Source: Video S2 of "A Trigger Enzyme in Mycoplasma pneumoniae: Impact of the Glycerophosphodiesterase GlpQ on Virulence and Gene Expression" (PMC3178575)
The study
The authors examine two related genes, glpQ and mpn566, in the lung bacterium M. pneumoniae, using purified proteins and transposon insertion mutants, and test what each gene contributes to metabolism, growth, movement and effects on host cells.

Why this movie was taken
It is one of three matching movies (wild type, glpQ mutant, mpn566 mutant) used to compare gliding. By caption and file order it shows the glpQ mutant GPM81, with the gene disrupted by a mini-transposon. Unsure: the caption mentions 5 highlighted tracks, but six track colours appear in the frames, the number given for the wild-type movie, so the files could be swapped. Living, unlabelled bacteria in a glass-bottom dish, in modified Hayflick medium with 3% gelatine, at 37°C. Single panel, greyscale light microscopy; coloured numbers and lines are tracks of individual cells, added afterwards, and report no molecule. Images every 2 s for 2 min; some movie frames are repeats. Scale bar 5 µm.

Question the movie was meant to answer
How do individual cells of this strain move over the surface, at what speed and in what pattern?

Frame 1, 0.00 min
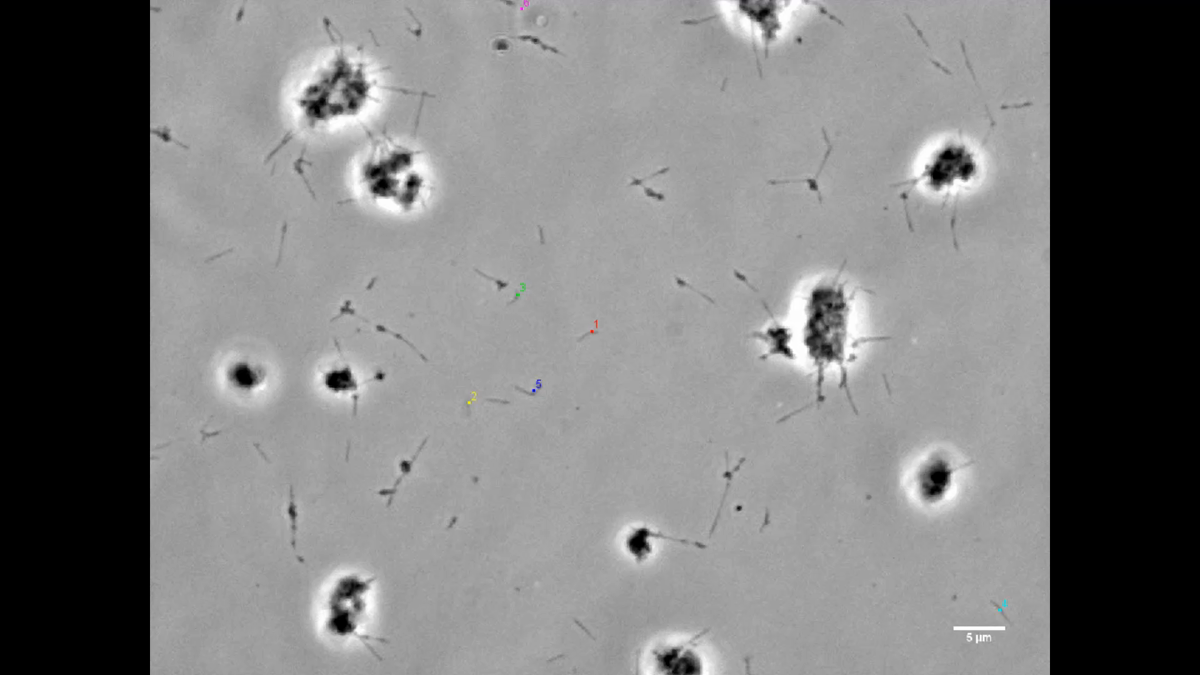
These are *Mycoplasma pneumoniae* cells, wall-less bacteria that a cytoskeleton holds in a slender shape. From other work, an attachment organelle at one pole carries the P1 adhesin complex, which binds sialylated glycans. On glass, serum glycoproteins from the medium probably supply these. Repeated binding, pulling and release, powered by ATP, are thought to draw the cell forward with the organelle leading, without flagella or pili.

GlpQ cleaves glycerophosphodiesters such as glycerophosphocholine to glycerol-3-phosphate, whose oxidation yields hydrogen peroxide. It is not a known part of the gliding machinery, so any motility defect in the mutant could be indirect, through metabolism or altered expression of other proteins. The movie tests how fast and how straight the cells glide, although whether it shows the mutant or wild type is uncertain.

The population is now split between free and clumped cells. Single cells, thin filaments roughly 2–4 µm long, lie flat on the glass, some with a thickened body and tapering ends. Others sit in thick, phase-dark aggregates with filaments radiating from their edges, so adhesion evidently works. The aggregates could come from cell-to-cell sticking or from growth in place. The six tracked cells are all separate individuals, marked only at their starting points; one frame cannot yet show which are gliding, or which pole leads.

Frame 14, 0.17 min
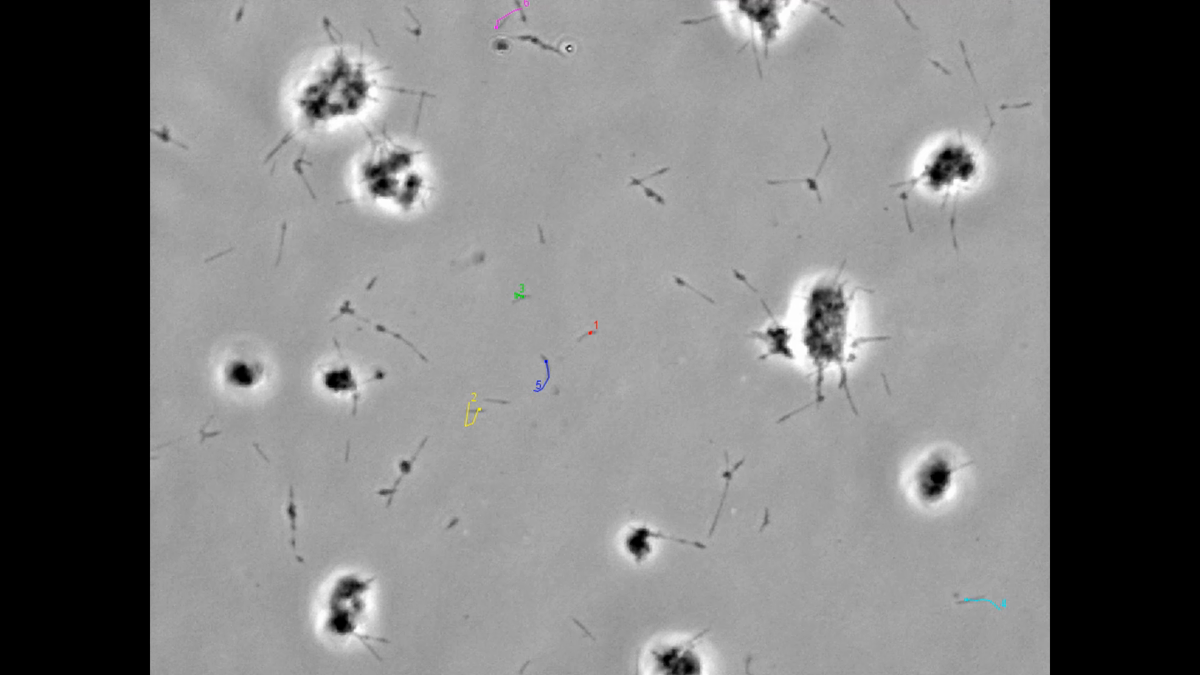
Gliding has started, but unevenly across the population. Cells 4, 5 and 6 each travel about 3–4 µm along gently curved paths in 10 s, roughly 0.3–0.4 µm/s. Wild-type cells glide at about 0.3–0.5 µm/s on sialylated glass in other work (PMC8498583), so this speed alone does not settle the strain's identity. Such directed paths fit repeated adhesin binding and release at a leading pole. The curves may reflect off-axis pulling by a bent or tilted organelle, though it cannot be resolved here.

Cell 2 does something different. Its mark leaps over 2 µm in the first 2 s, above 1 µm/s, while its faint body appears at a new angle; the body then swings through nearly a right angle and settles about 1 µm from where it began. A loosely held cell turning about a contact explains this better than gliding. Cell 3 shifts locally and cell 1 barely moves, while most other filaments and all the aggregates stay anchored. Attachment therefore does not guarantee gliding.

Beside cell 3, an untracked filament with a thickened body bends, then blurs and shifts away from its old site, so it has probably come off the glass. Adhesion is reversible, and passive drift must be kept apart from gliding.

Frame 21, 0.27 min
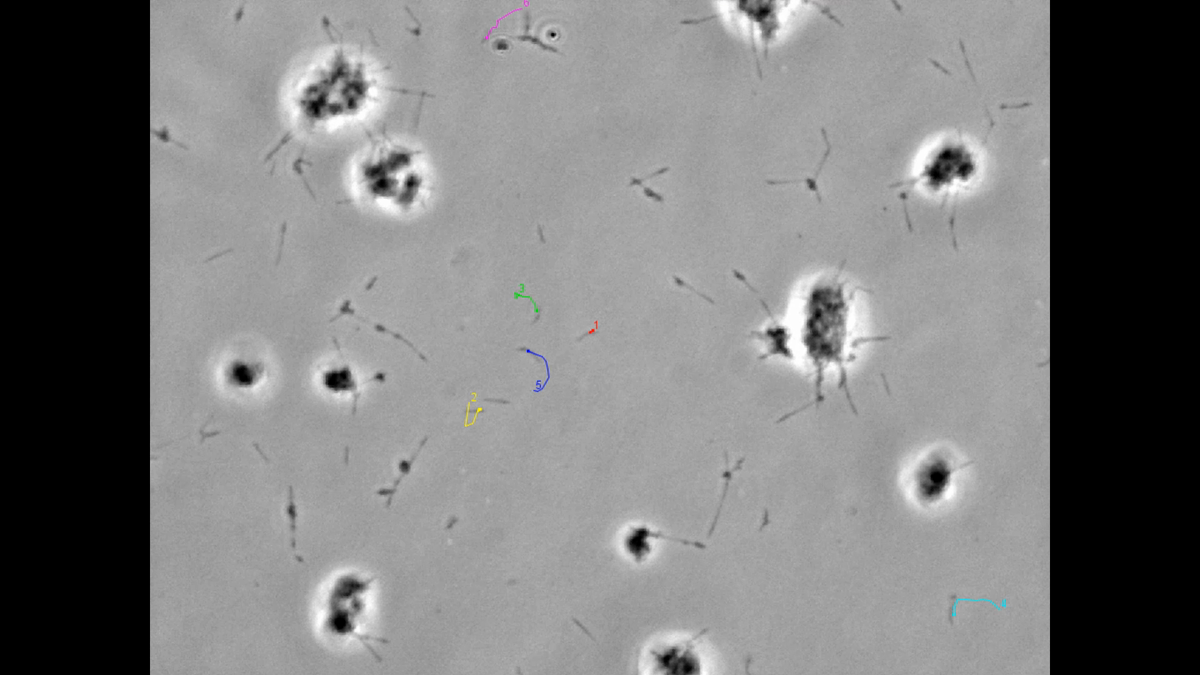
Gliding is intermittent within single cells. Cell 3, which had only shifted locally, now sets off and covers about 2.5 µm along a hooked path in roughly 6 s, near 0.4 µm/s. Cell 2 has stopped where its turn ended, and cell 1 still barely moves. A stationary cell can therefore still be able to glide; perhaps it stalls while adhesins hold on without productive pulling, or while a second contact anchors the body.

Cells 5 and 6 keep moving at roughly 0.3 µm/s. Cell 5 continues turning the same way, fitting a sustained off-axis pull. Cell 4 turns almost at right angles, and its filament swings into line with the new heading, as expected if the front steers and the flexible body follows.

Untracked cells glide too: one filament enters at the edge of the field, so the six tracks do not include every mover. The loosened cell beside cell 3 fades further, supporting detachment, while the aggregates stay fixed.

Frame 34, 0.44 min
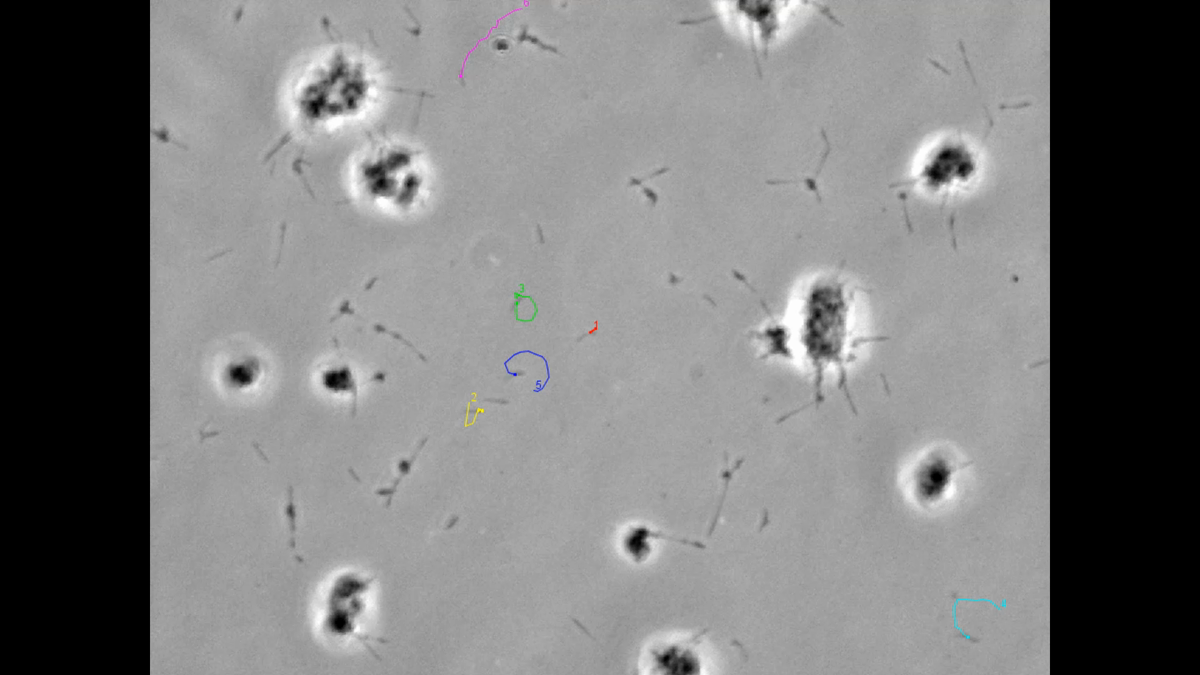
The gliders keep turning in a consistent sense, so curvature looks like a property of each cell's run. Cell 3 completes a tight loop about 2 µm across and returns close to where it set off, covering roughly 4 µm in 10 s. Cell 5 continues its turn into a hook and cell 4 bends again the same way, while cell 6 takes a much wider arc at about 0.5 µm/s. Cell 3 circles in the opposite sense to cells 4, 5 and 6, which argues against a common flow carrying them. It fits a bias within each cell, probably from an off-axis organelle or uneven adhesin pulling. Such looping costs little speed but keeps net displacement small.

Cells 1 and 2 remain stalled. An untracked filament near a branched, stationary cell bends and starts to glide toward it. Beside the large aggregate, a thick-bodied cell and the thin filament continuous with it part at about 0.33 min, and the thin piece then moves off by itself. This could be scission or two touching cells separating. A new attachment organelle can form before division is complete (PMC4923136), so a daughter that glides at once would be plausible. The aggregates hold fast.

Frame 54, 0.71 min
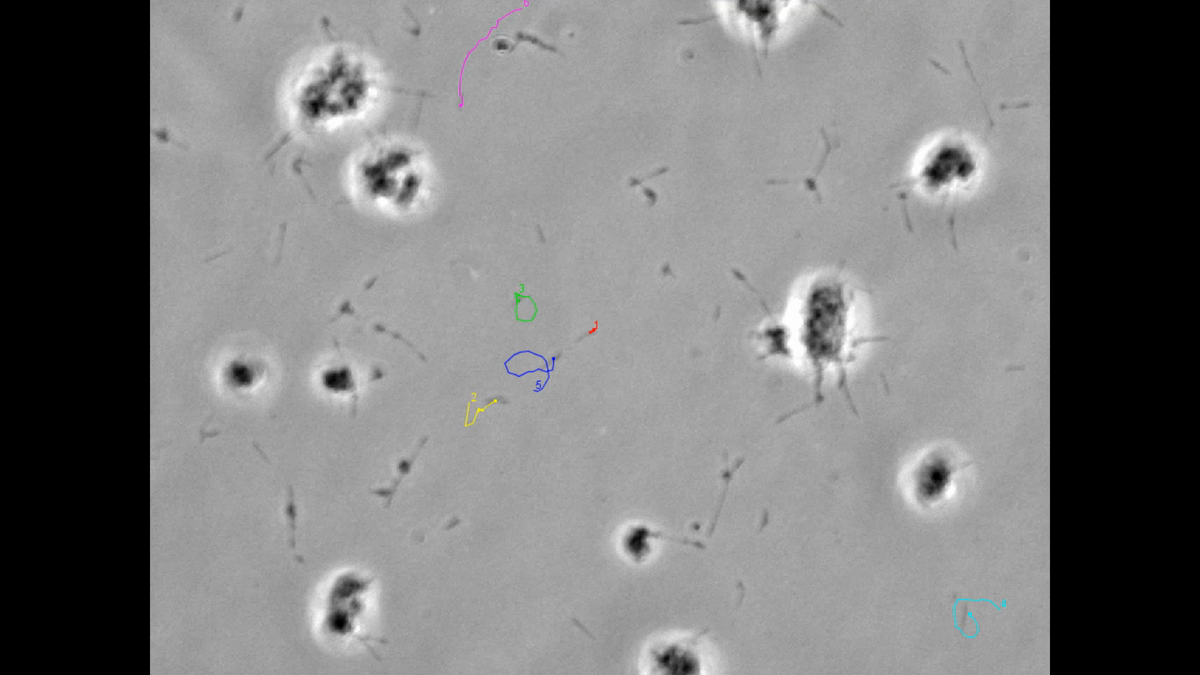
The gliders are switching state independently, so run, turn and pause look like properties of each cell rather than of the dish. Cell 6 covers nearly 3 µm and then halts for about 8 s, while cell 2 leaves its long stall and advances over 1 µm. Pauses are therefore reversible, perhaps because adhesins lose and regain coordinated pulling. Cell 2's advance brings its body alongside a neighbouring filament that has been lying still, so the two now overlap and look like one bent cell.

Cells 4 and 5 keep their earlier turning sense. Cell 5 closes its loop and crosses its own path at roughly 0.3 µm/s; cell 4 spirals inward more tightly at about 0.2 µm/s. This persistence supports an off-axis pull at the front, and crossing its trail shows that visited glass remains usable to cell 5.

Cells 1 and 3 stay put. Two untracked filaments show that cells move both away from and toward stationary groups. One leaves the side of an aggregate at the field's edge and glides about 5 µm, near 0.3 µm/s. Another glides up to a branched, immobile cell at about 0.5 min and stays there. Such arrivals could help aggregates grow by cell-to-cell sticking. The aggregates themselves remain anchored.

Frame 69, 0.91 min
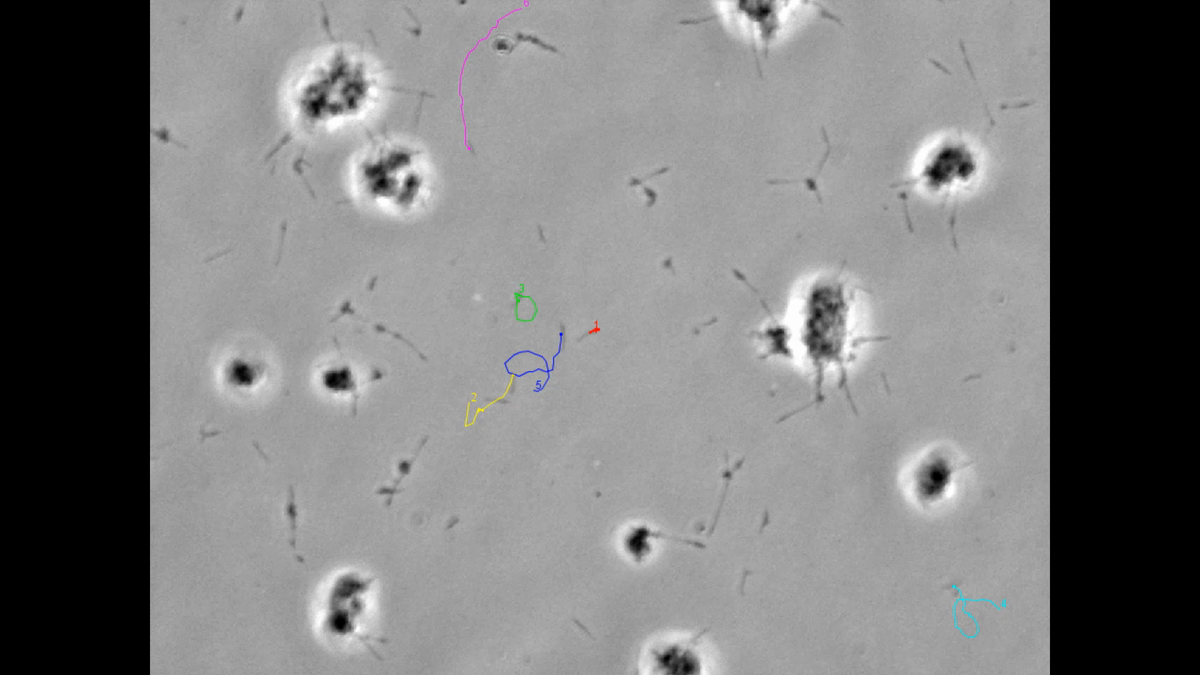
The turning bias turns out to be temporary: cells 4 and 5, which had been circling, straighten out and leave their loops. Cell 4 crosses its earlier track and covers about 3.5 µm at 0.3 µm/s; cell 5 heads away from its loop for about 2.5 µm at just over 0.2 µm/s. A fixed bend in the organelle would keep them circling, so the off-axis pull I favoured is probably adjustable, perhaps as the organelle flexes or the balance of engaged adhesins shifts. Straighter runs convert similar speed into more net displacement.

Cell 6 resumes immediately after its pause and glides over 4 µm at 0.3–0.4 µm/s on a gentle arc, so its machinery stayed competent. Cell 2 sustains its restart through a turn of over 2.5 µm and then nearly stops. It pulls free of the neighbour it had come to lie against and leaves it in place, so contact with another cell did not trap it.

Cells 1 and 3 remain stalled and the aggregates anchored. The thin filament that parted from its thick-bodied partner now glides and reorients alone near the large aggregate, so it has working gliding machinery of its own.

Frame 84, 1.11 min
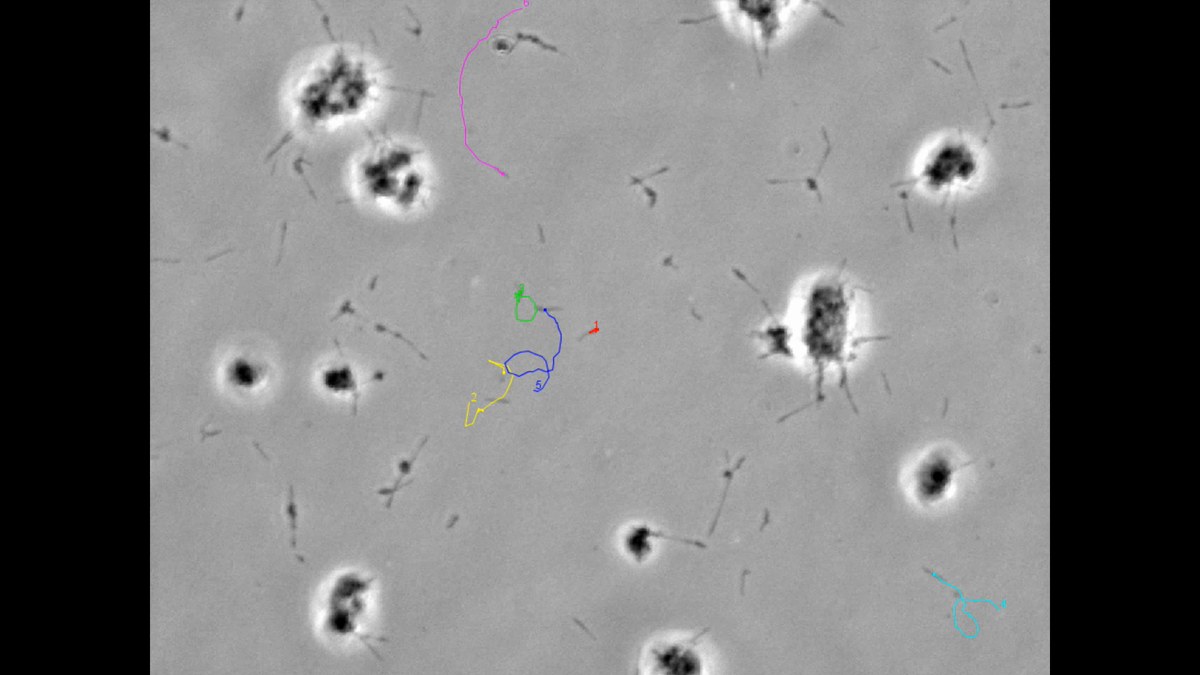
The turning bias proves more durable than I suggested at 0.91 min: cell 5 glides straight only briefly, then curves back in its original sense. It covers about 3 µm at roughly 0.25 µm/s, and its trailing body swings into line. Cell 6 also bends more tightly in its usual sense over about 3.5 µm, then slows sharply in the last few seconds. A persistent handedness of variable strength fits an off-axis organelle whose angle or adhesin engagement fluctuates, though neither is resolved here.

Cell 4 stays on its nearly straight course, about 2.5 µm at 0.2 µm/s. Cell 2 resumes and advances about 3 µm, its body moving with the track, before the mark doubles back 1.5–2 µm. The return could be a pivot, a sharp turn, or the tracking mark switching cell ends, so it is weak evidence for reversed gliding.

Cells 1 and 3 only jiggle in place and the aggregates stay anchored. Untracked filaments glide in at two edges of the field, and another glides toward an aggregate, so motile cells are more numerous than the six tracks suggest.

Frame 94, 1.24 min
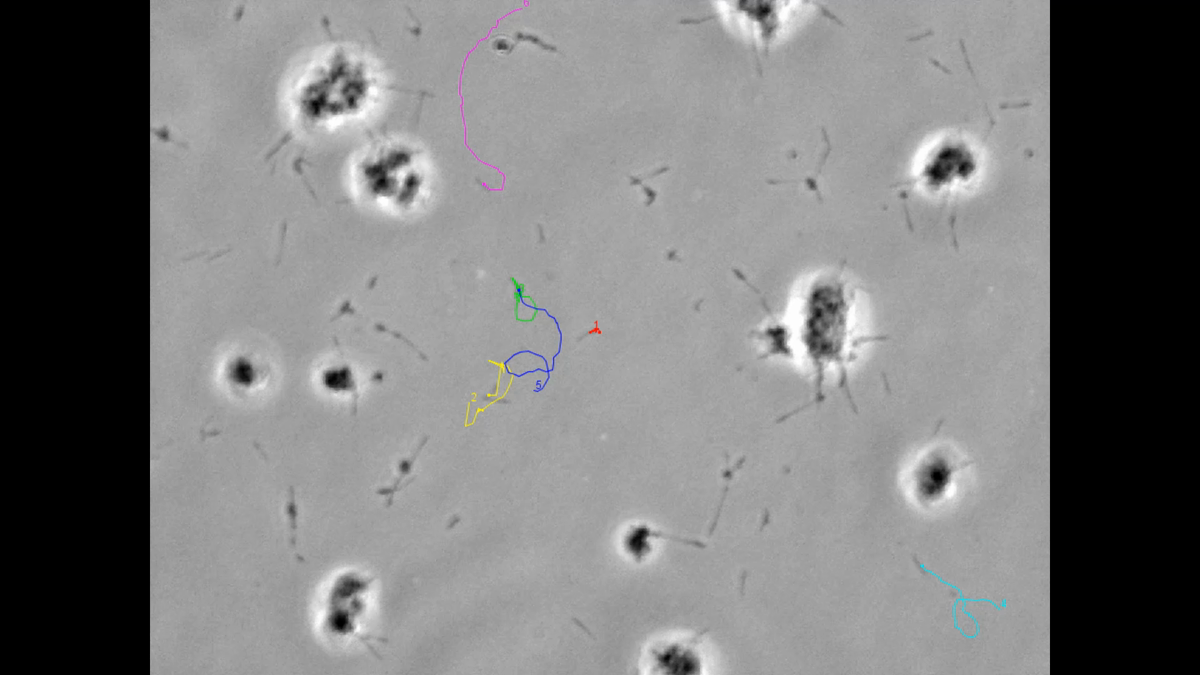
The gliders' turning bias is not fixed: cells 5 and 6 now both curve opposite to their usual sense, so the persistent handedness I favoured at 1.11 min looks too strong. Cell 6 resumes after its slowdown and makes a tight U-turn over about 3.5 µm. Cell 5 covers a similar distance, bending the other way only at the end. The pull at the front can probably shift to either side, perhaps through organelle flexing or uneven adhesin release.

Cell 3 ends its long stall with two steps totalling nearly 2 µm, then stops. Cell 5 then reaches the site cell 3 had occupied; contact could matter, but the timing may be coincidence.

Cell 2's curved filament swings back toward its stationary neighbour before its track jumps there, so the reorientation is real, but the jump is too abrupt to read as gliding speed. Cell 4 slows slightly, to just under 0.2 µm/s. Several untracked filaments move about 2 µm, while cell 1 and the aggregates stay anchored.

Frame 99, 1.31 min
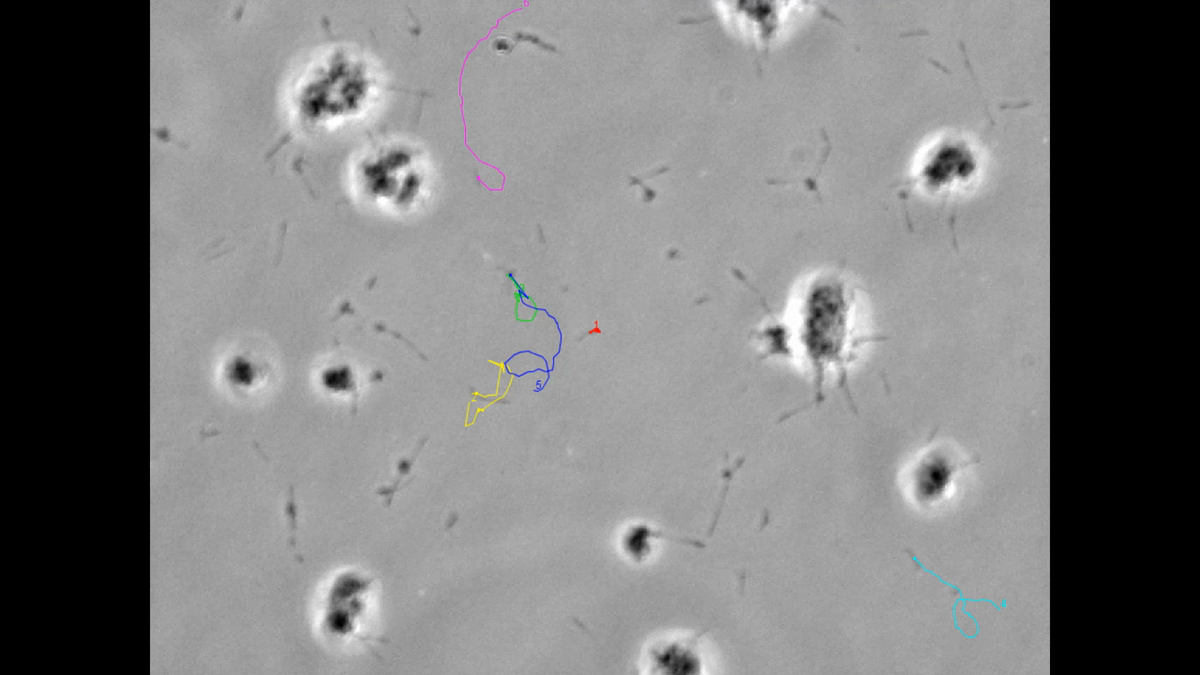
Cells 3 and 5 have met, and the two can no longer be reliably told apart. Cell 5's track first backs up by about 1 µm, then leaps roughly 2.5 µm in 2 s to land where cell 3 had just stopped. That is over 1 µm/s, several times faster than any earlier run, and it follows a straight line. The mark has probably switched to the other cell, or to the other end of one body, so I would not read it as a burst or a reversal. Contact itself seems real, but whether it changes either cell's adhesion is unclear.

Elsewhere gliding continues normally. Cell 4 holds its straight heading for about 1 µm, picking up to about 0.25 µm/s. Cell 6 slows to about 0.2 µm/s as it leaves its U-turn. Cell 2 moves on by about 1 µm, mostly in the second half of the interval, at a rate compatible with gliding, so it is still motile after the earlier jump. Cell 1 and the aggregates stay anchored.

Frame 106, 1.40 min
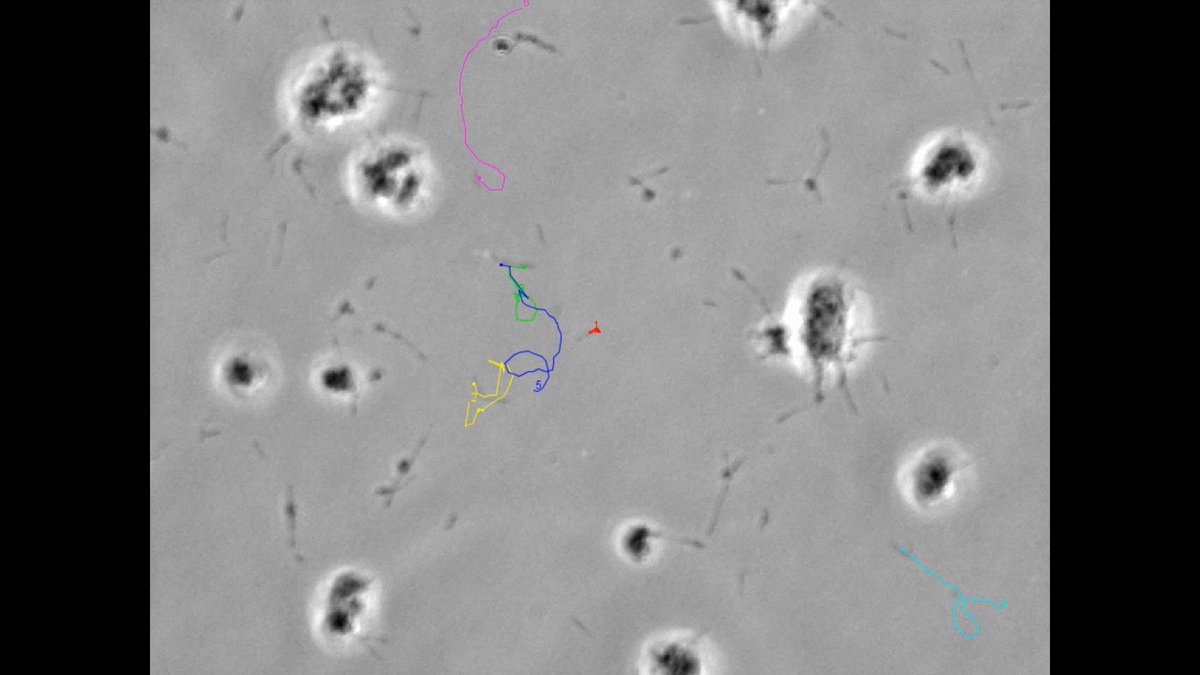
Gliding again switches off in one cell while it continues in others, which fits pauses being set cell by cell. Cell 6, still creeping as it left its U-turn, makes no measurable advance over these 5 s. Cell 2 covers about 1 µm and then halts. Cell 4 keeps its straight heading for about 1.5 µm, near 0.3 µm/s, so it has regained most of its early speed without resuming its loops. Its adhesins are probably pulling more evenly across the front.

At the meeting of cells 3 and 5, the two marks now diverge to about 2 µm apart along one bent filament some 4–5 µm long. That is clearly longer than either cell was alone, so two cells probably lie end to end and are sliding apart. The marks could still have changed places or shifted along the bodies, so I would take no speed from either.

Among untracked cells, one filament near the field's edge glides about 1.5 µm, and another swings away from a parallel neighbour. Cell 1 and the aggregates stay anchored.

